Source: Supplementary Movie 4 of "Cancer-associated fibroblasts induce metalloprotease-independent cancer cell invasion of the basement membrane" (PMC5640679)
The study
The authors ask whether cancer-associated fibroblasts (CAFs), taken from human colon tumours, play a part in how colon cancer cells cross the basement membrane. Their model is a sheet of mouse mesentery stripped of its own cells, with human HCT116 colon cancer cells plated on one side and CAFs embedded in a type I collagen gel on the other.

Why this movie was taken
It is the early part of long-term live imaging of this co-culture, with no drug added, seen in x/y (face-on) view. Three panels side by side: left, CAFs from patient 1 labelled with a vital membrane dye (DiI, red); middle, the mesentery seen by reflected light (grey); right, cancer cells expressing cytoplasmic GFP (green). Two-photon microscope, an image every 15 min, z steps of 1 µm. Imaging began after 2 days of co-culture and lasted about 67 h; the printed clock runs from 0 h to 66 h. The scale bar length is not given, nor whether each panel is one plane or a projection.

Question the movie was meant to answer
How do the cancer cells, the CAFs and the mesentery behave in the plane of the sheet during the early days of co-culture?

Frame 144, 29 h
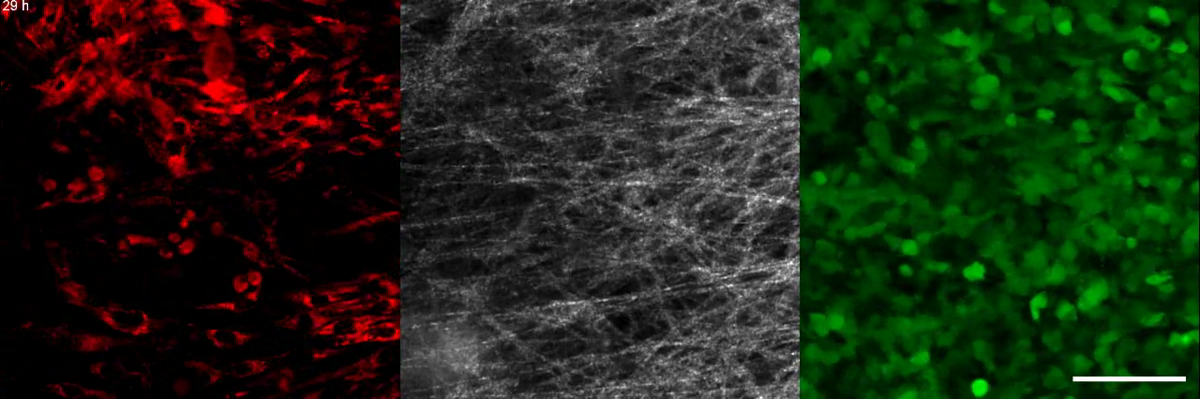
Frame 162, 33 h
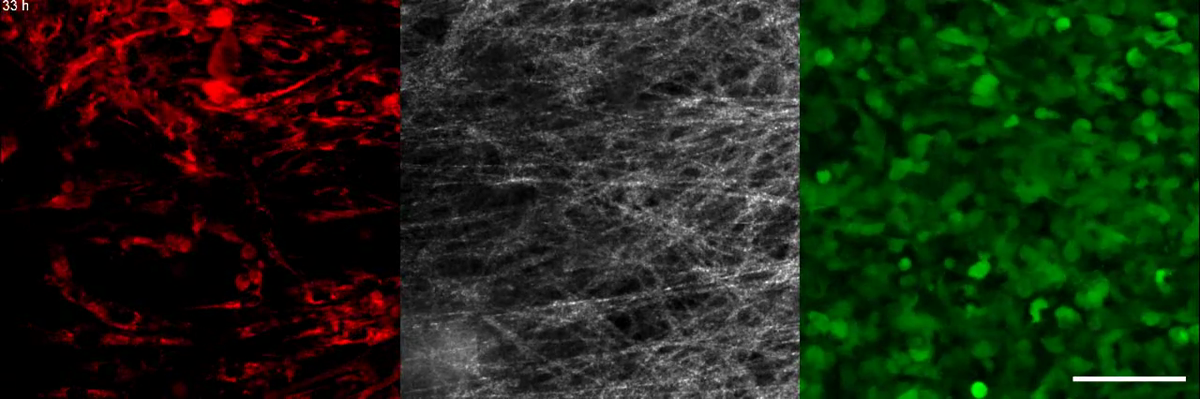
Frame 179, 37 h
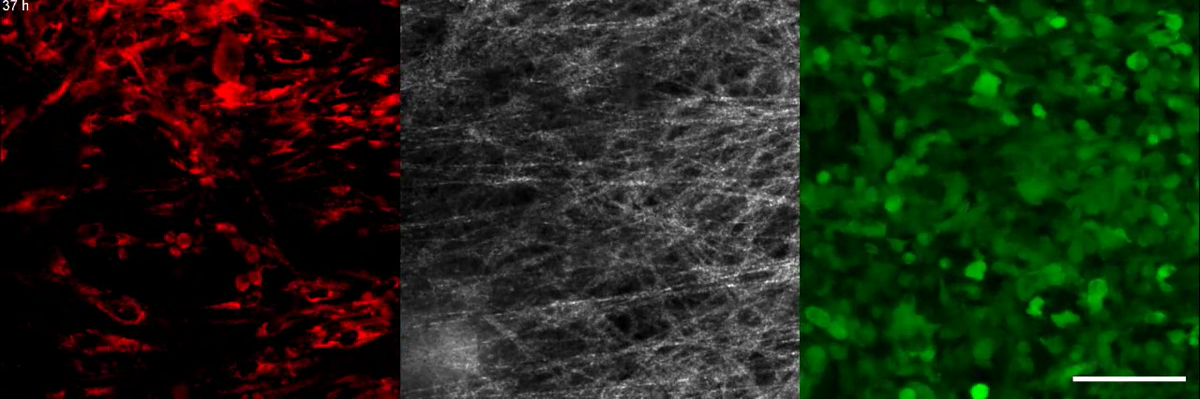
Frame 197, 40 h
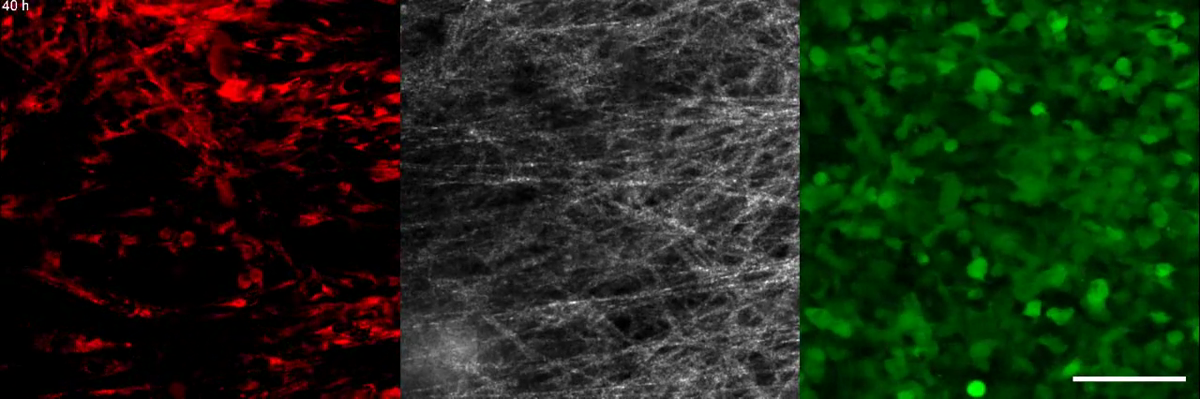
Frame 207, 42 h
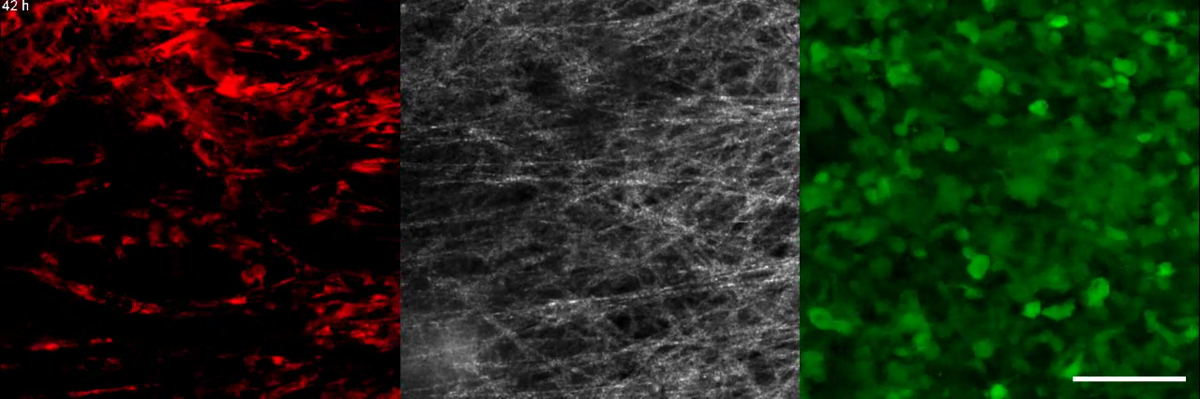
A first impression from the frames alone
A small dark pocket in the mesh outlives the CAF group beside which it appeared. Seen: from about 28-29 h a small dark pocket becomes clear under a fibre segment that brightens and curves by 33 h, beside the gathering and re-spreading CAFs. That group migrates out of the field by about 41 h. The pocket blurs around 40 h, yet a dark spot is still recognisable at the same place in the 52-64 h frames. Other dim patches fade or shift. Inference: it may be a small plastic (non-elastic) fibre displacement left by CAF pulling, or local proteolysis. A natural pore brought into the plane by a depth change is a serious alternative.

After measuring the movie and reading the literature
The dark pocket was there before the fibroblasts gathered
A small dark gap in a sheet of mouse tissue that seemed to be left behind by a group of tumour fibroblasts was already there, in the same place with nearly the same shape, when filming began, so this group did not make it.

The question was whether a dark pocket in the mesentery mesh is a lasting mark of a CAF group that gathered beside it and left. The pocket is real and outlasts the group. The key step, that it appeared at 28-29 h, is wrong. Two limits come first: there is no CAF-free movie and no z-stack, and CAFs had two unfilmed days on the sheet, so where the pocket came from is untested.

In single drift-corrected frames the pocket is among the darkest 1% of the field in 136 of 136 frames before the claimed onset. Pocket and arched fibre are plain by eye at frames 5 to 60, and the patch correlates at 0.94 at frame 1 with its 30-37 h state. The fibre's 'brightening' is a return to its starting value after a dip to 1.39 at frame 131. The first reader probably caught recovery from that dip (inference).

Pulling the mesh apart should separate fibres on either side. Between frames 121 and 166 the change was -0.02 px vertically and -0.15 px horizontally, within about 1.5 sd of 57 other pores and not an opening. A synthetic 1 px opening is read as 0.45/0.30 px; openings below about 0.5 px would be missed.

Two measurements go against a wholly passive pore. Its deepening between 3-13 h and 27-41 h is the second largest of 70 pores, and the patch to its left moved 0.38 px during the visit, more than 96% of equivalent patches. I looked at several patches and intervals, so one such value is weak evidence, but slight deformation cannot be excluded. The deepening began by about 10 h with almost no red over the pocket, was deepest at 35-41 h after the group's signal had fallen, and had gone by the end. Contrast is unrelated to CAF signal (Spearman -0.02 and -0.08).

The pocket belongs to a common kind: 64 of 70 early pores last to the end, equally often at low and high CAF signal. In Movie 6 97% of 40 dark spots persist against 32% by chance; in rendered Movie 8, 57.5% against 20%. All these sheets carried CAFs.

The source paper discusses pre-existing gaps and weak regions that CAFs stretch, shows dark gaps in the mesentery reflection image (Supplementary Fig. 3a), and shows lasting CAF modification in bulk (Fig. 4f). Weak spots are also known in zebrafish skin. Seen: a pore older than this gathering. Inferred: that it is native to the sheet. Nothing new is left.

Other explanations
1) This CAF group created the pocket by lasting displacement: about 1%; excluded by 136 of 136 earlier frames. That it slightly deformed a pre-existing pocket and left a lasting sub-pixel shift: about 6%. For: left patch moved 0.38 px, 96th percentile, during the visit. Against: pocket did not open, and its darkness returned to the start value.
2) Proteolysis during this visit: about 2%. For: deepening 2nd of 70 pores. Against: begins before the visit and reverses.
3) Made by CAFs in the 2 unfilmed days: about 15-20%; not testable here. Against: dark pores are field-wide regardless of CAF signal during the film.
4) Depth or focus change creates the pocket: rejected for its existence, likely for the 45-50 h blurring (sharpness 10.7 to 8.5 by frame 221), possible for the deepening.
5) Compression or drift: frame 1 is blocky; drift under 3 px, corrected.

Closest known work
PMC5640679 (opened; source, nearest): pre-existing gaps and weak regions in the same mesentery, which CAFs widen, and lasting CAF modification of the sheet (Fig. 4f). Same: an opening in the same sheet. Differs: no widening measured here. Left as new: nothing beyond one stable pore.
PMC6581915 (opened): pre-existing 1-4 µm weak spots in the zebrafish skin basement membrane zone; other tissue and cells.
PMC8781335 (opened): natural holes in the collagen plate beneath human peritoneal mesothelium; other sites and scale.
PMC6175826 (abstract only): matrix plasticity in hydrogels, the proposed mechanism.

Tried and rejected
Drift and local registration (under 3 px). Panel means are near constant, so only local ratios were used. Thresholded area was unstable (137 to 974 px) and not relied on. Positive controls: synthetic opening recovered, and a real large darkening elsewhere (y 91, x 77: 2.15 to 0.95) found by the same map. Added on checking: single-frame count, null distributions for opening, displacement and darkening over other pores, and Movie 8. My earlier statement that local displacement was within field noise was too strong: for frames 121-166 the left patch exceeds it (0.38 px against a field 90th percentile of 0.25). My earlier 'second darkest at nearly all times' is narrowed to 49 of 64 blocks. Movie 5 as supplied shows 42 h at frame 170 of 172, not 67 h, and was not used.

